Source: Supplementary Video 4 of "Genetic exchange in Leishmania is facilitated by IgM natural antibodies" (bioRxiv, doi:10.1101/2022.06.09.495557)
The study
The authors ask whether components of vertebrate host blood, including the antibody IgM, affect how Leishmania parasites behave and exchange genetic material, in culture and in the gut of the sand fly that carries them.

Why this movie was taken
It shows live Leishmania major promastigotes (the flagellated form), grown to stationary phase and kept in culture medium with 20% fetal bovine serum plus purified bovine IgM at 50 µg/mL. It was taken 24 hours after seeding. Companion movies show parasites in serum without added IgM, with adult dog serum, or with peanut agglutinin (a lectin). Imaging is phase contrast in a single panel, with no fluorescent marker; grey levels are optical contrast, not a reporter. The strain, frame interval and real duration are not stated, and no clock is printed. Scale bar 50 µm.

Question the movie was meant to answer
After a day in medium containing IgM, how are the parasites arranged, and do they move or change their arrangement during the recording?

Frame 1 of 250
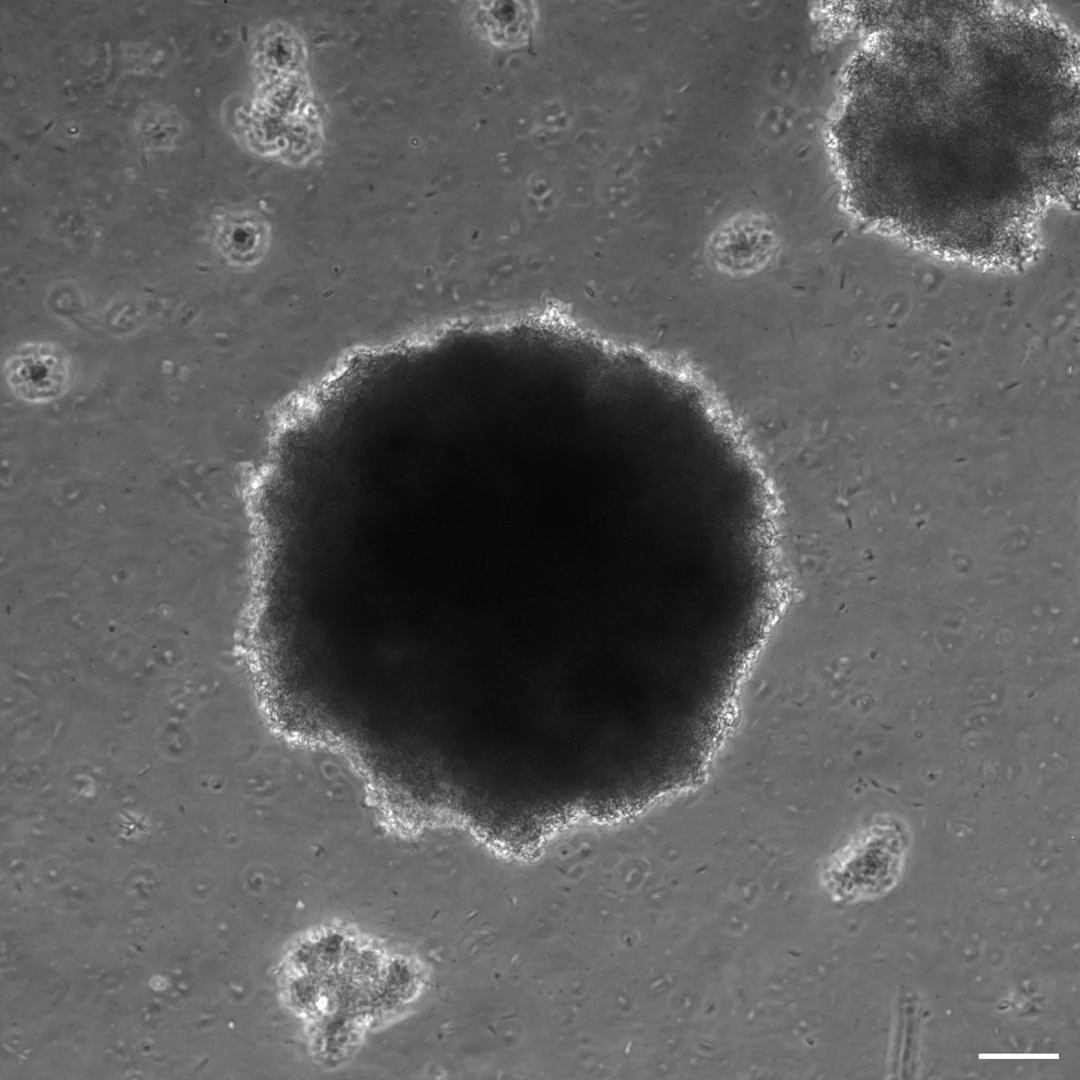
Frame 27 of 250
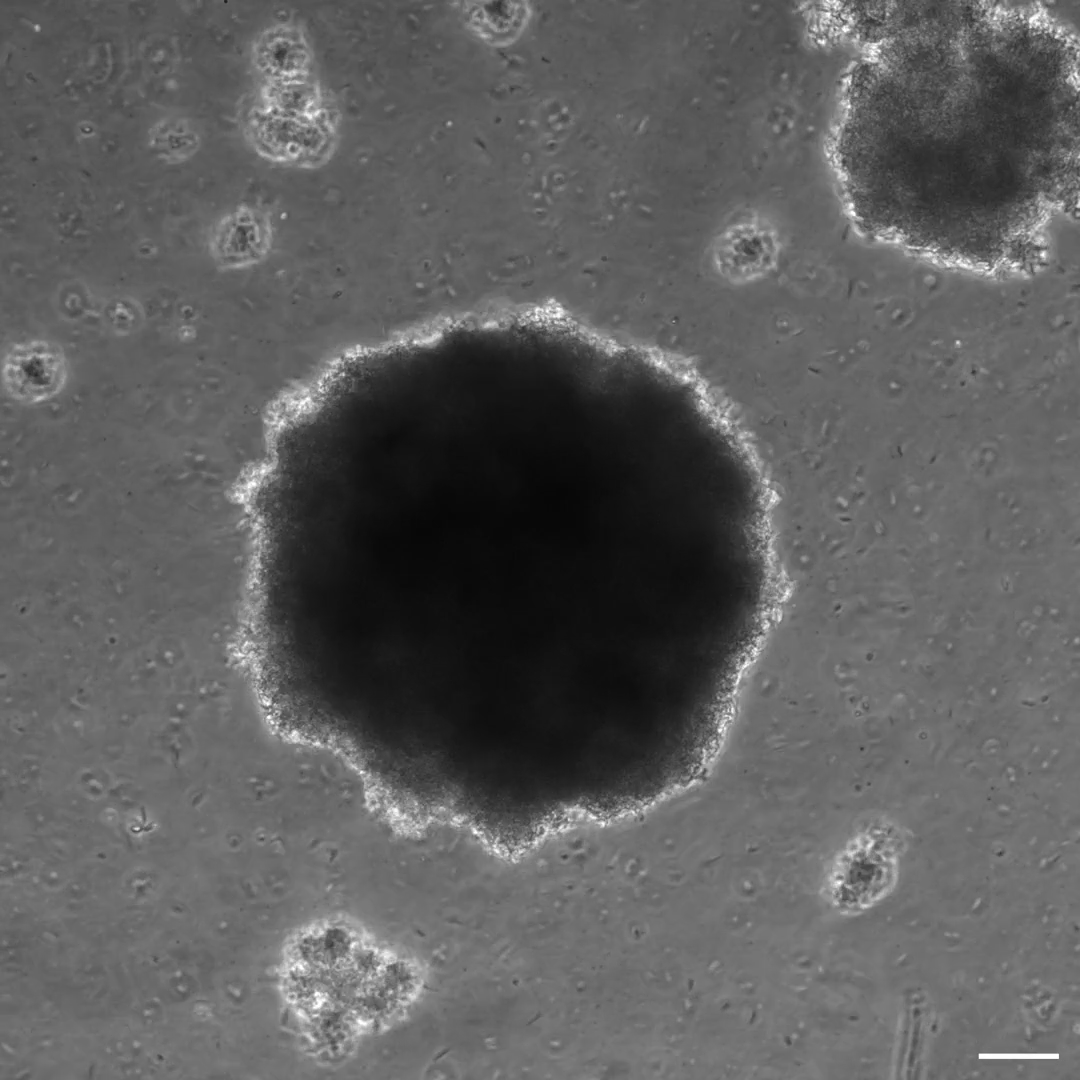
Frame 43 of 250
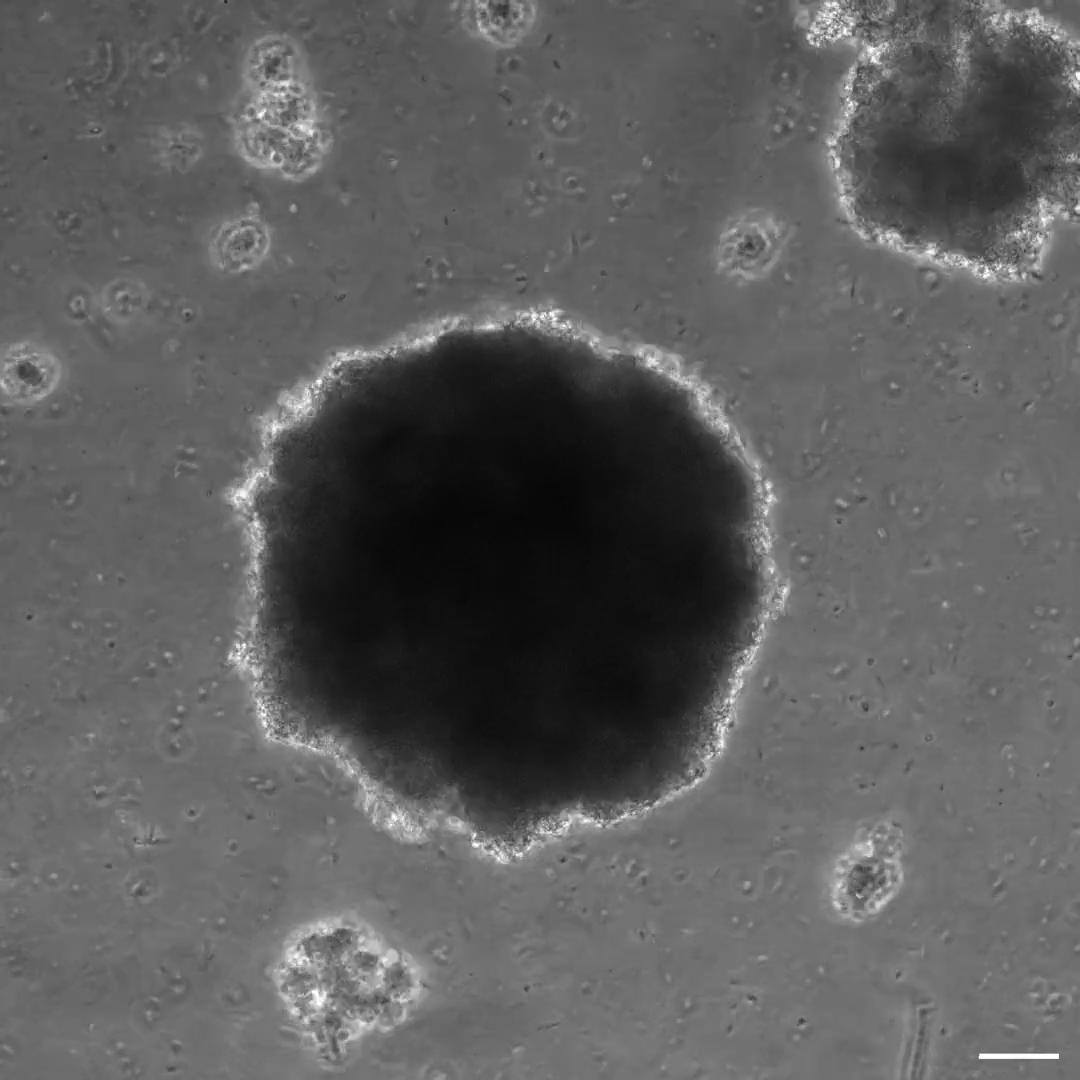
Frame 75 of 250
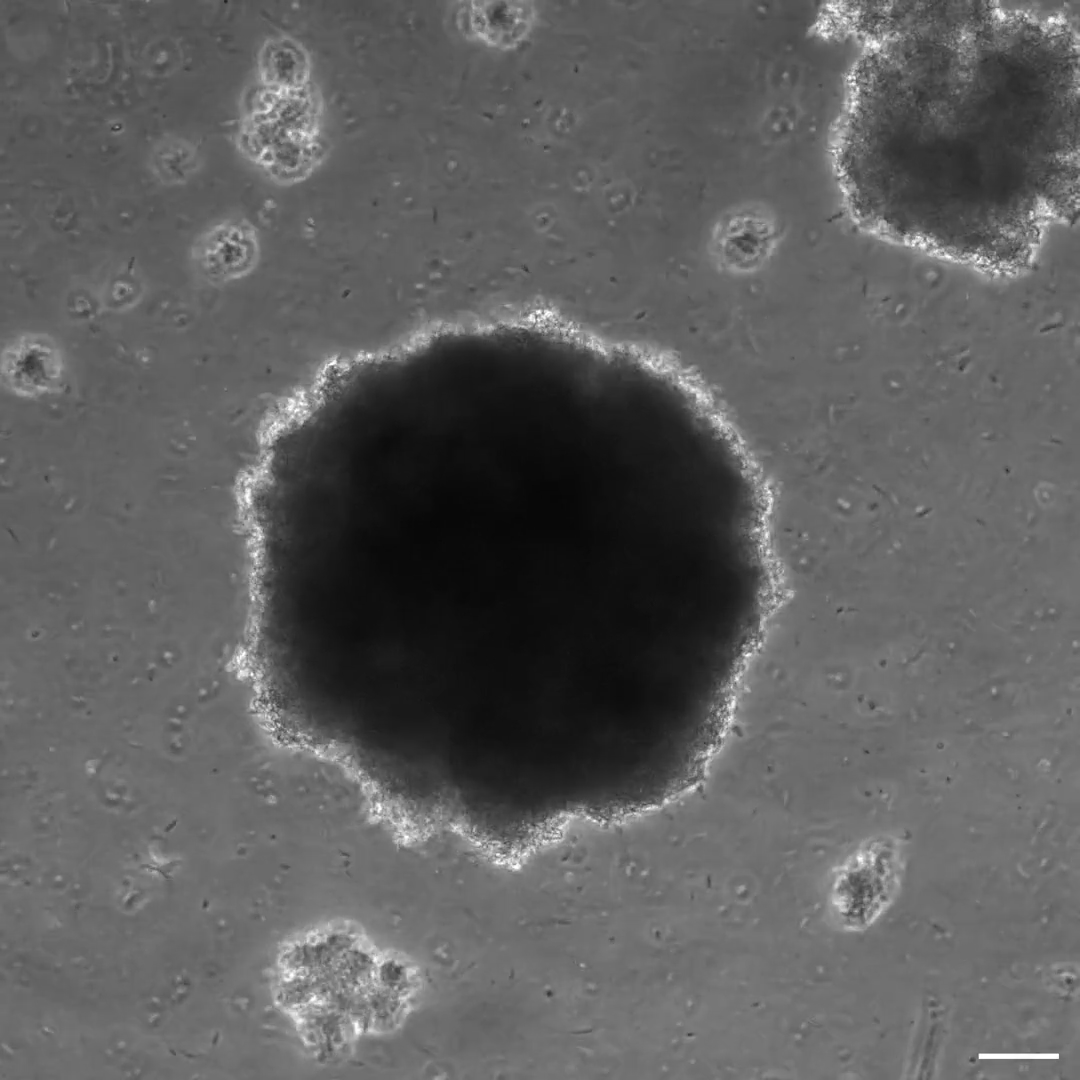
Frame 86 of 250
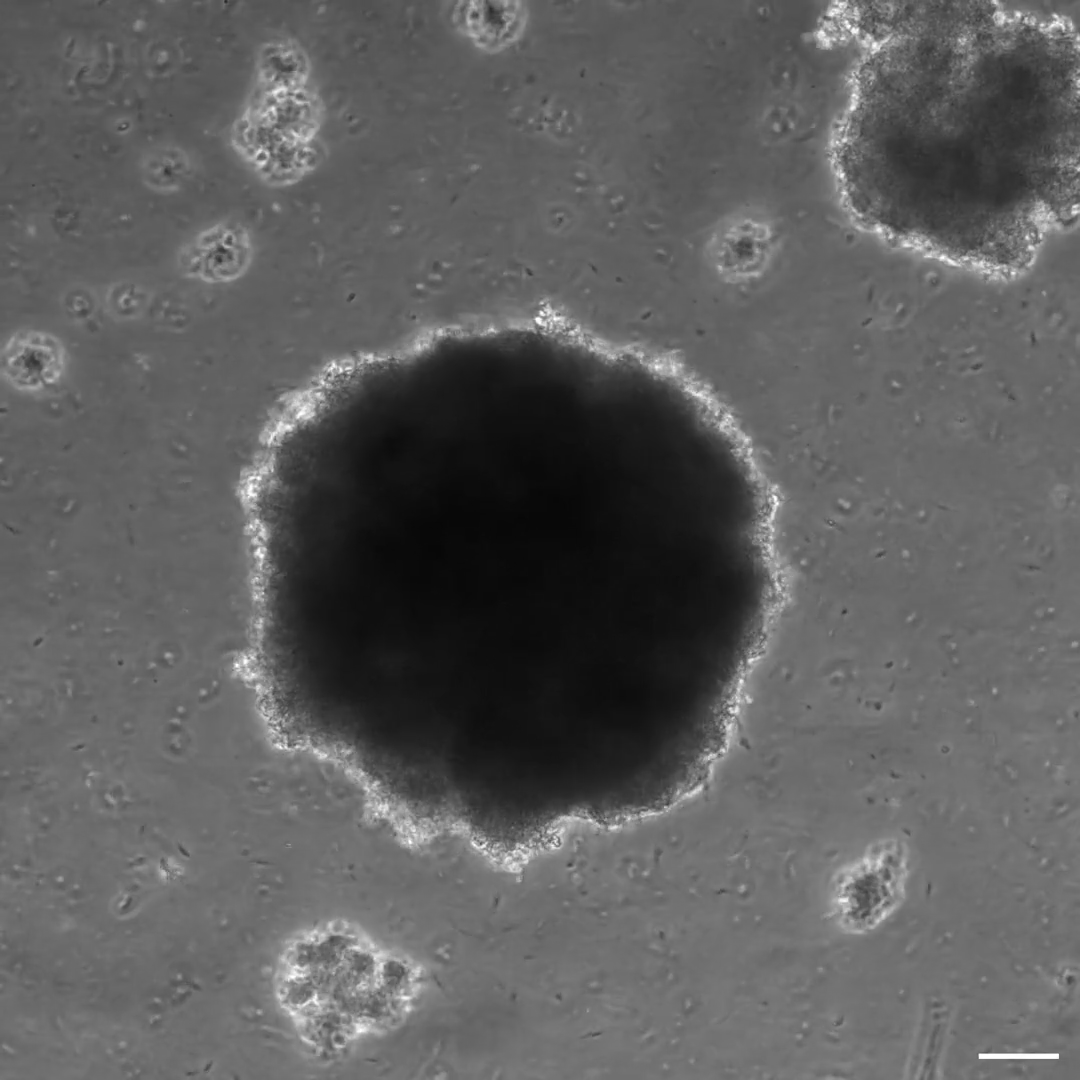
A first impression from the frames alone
The rosette travels far further than the fibre-like object that could serve as a flow marker. Frames: the rosette travels roughly 105 µm overall while opening and closing its arms. The fibre-like object shifts in a broadly similar sideways direction but only by roughly a third of that, by eye. Inference: drift could give the bias in direction while the beating of a few joined cells adds propulsion. However, the fibre may touch the substrate or lie at another depth, so it is an imperfect tracer. Joined cells might be IgM-linked, incompletely divided, or in a contact relevant to genetic exchange; the frames do not separate these.

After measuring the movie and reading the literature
Travelling parasite rosette is probably carried by drift
A small star-shaped group of parasites crosses about 106 µm of the field, but one featureless dark speck beside it goes about 124 µm in nearly the same direction, so the journey does not need swimming, although most other nearby bodies moved less.

Two tests this question needs cannot be run here: whether the neighbouring speck is passive, and whether it lies at exactly the rosette's depth. The verdict is therefore a judgement.

Beside the large IgM clump, one small rosette of a few slender promastigotes joined at a hub moves across the lower left of the field. The first reader measured it well by eye. It is a single continuous object, its net displacement is 105.7 µm, and its arms reorient throughout. The fibre-like object moves 33.9 µm, about a third as far.

The suggestion that beating of the joined cells supplies the missing distance is not supported, because the fibre is a poor reference. A compact dark dot, starting 29 µm from the rosette, stays in view for all 250 frames and covers about 124 µm, almost straight, at 43 deg against the rosette's 35 deg. The rosette ends 20 µm behind it along that path. Over the whole field, 44 of 48 dot-like tracks share the rosette's direction and 5 of 48 equal or exceed its distance over the same frames. The large clump shifts only about 11 µm, so this is flow of the medium and not the stage.

The counts also speak against an easy answer. Within 100 µm of the rosette only 2 of 18 long tracks match it, one of them doubtful, and 14 of 18 go less than a third as far, though 16 of 18 go its way. Drift that varies with depth would do this, and the sharper dot-like bodies are the faster ones (median 0.50 against 0.20 of the rosette's distance), but depth was not measured. The rosette also wanders more than clean dots, 6.7 against 2.1-3.0 µm rms. Beating could cause that; so could uneven flow or arms shifting the centroid. Arm asymmetry did not predict later motion, in a weak test. I put drift as the main cause at 0.75.

Without added IgM (Video 7), 2 of 2 small joined groups stay within 2-3 µm, as do nearby dark bodies; attachment could also explain it. No opened movie repeats this condition.

The paper does not track the rosette in the text, figures or supplement I examined, Figs 1 and 2 and Supplementary Fig. 2 included. Self-propelled rosettes are established in Caulobacter. What joins these cells cannot be told from phase contrast. The observation is real; the long travel is probably passive, and nothing new is demonstrated.

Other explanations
1. Self-propulsion supplies a large share of the net travel: about 0.20. For: most near bodies are slower (14 of 18 below a third); excess wobble. Against: it lags the secure dot along the drift; shape offset does not predict later residual motion (r -0.02 to 0.03 at lags +5 to +15, null 95% 0.37-0.40; negative lags also inside the null), a weak test without a positive control.
2. Tracking artefact or different groups passing through: about 0.03; frame strips are continuous.
3. Stage or image drift: about 0.02; the clump and some bodies hardly move.
The 25 µm offset from the dot may be flow gradient, centroid shift or active motion; not separated.
Cause of the join (IgM, incomplete division, mating contact): untested. Small joined groups also appear without added IgM, so added IgM is not needed for a few cells to be together.

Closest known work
Nearest paper opened: PMC7568532 (passages), Caulobacter rosettes propelled by flagella of a few member cells and rolling near a surface. Same: few-cell flagellated rosette that translates. Differs: bacterium, 3D kinematics demonstrating activity; here a neighbouring tracer accounts for the travel. Left as new: nothing demonstrated.
PMC8794473 (opened, a check, no rosette or clumping passage returned) and PMC9144296 (opened, a check, no match for rosette, clump or IgM): Leishmania hybridisation, not rosette motion.
PMC8238501 (search listing, a check, not opened): 3D swimming of single Leishmania mexicana.
Leishmania culture rosettes are acknowledged in the source paper (ref 17, not opened).

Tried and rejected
Automatic template tracking (lost rosette near frame 82), replaced by seeded centroid. First cluster seeds misplaced, redone. Track 'dot1' seems to switch objects; counted but not called secure. Shape-leads-heading test: nothing significant, no positive control. Swimmer check: 19 of 124 short tracks fast or upstream, up to 2.9 µm/frame, so bodies leaving the drift are detectable, though some may be linking errors. Video 1 clump tracks discarded for low NCC. The dot-like class in a check uses thresholds chosen once (darkness and quiet surroundings), an imperfect proxy for focus.

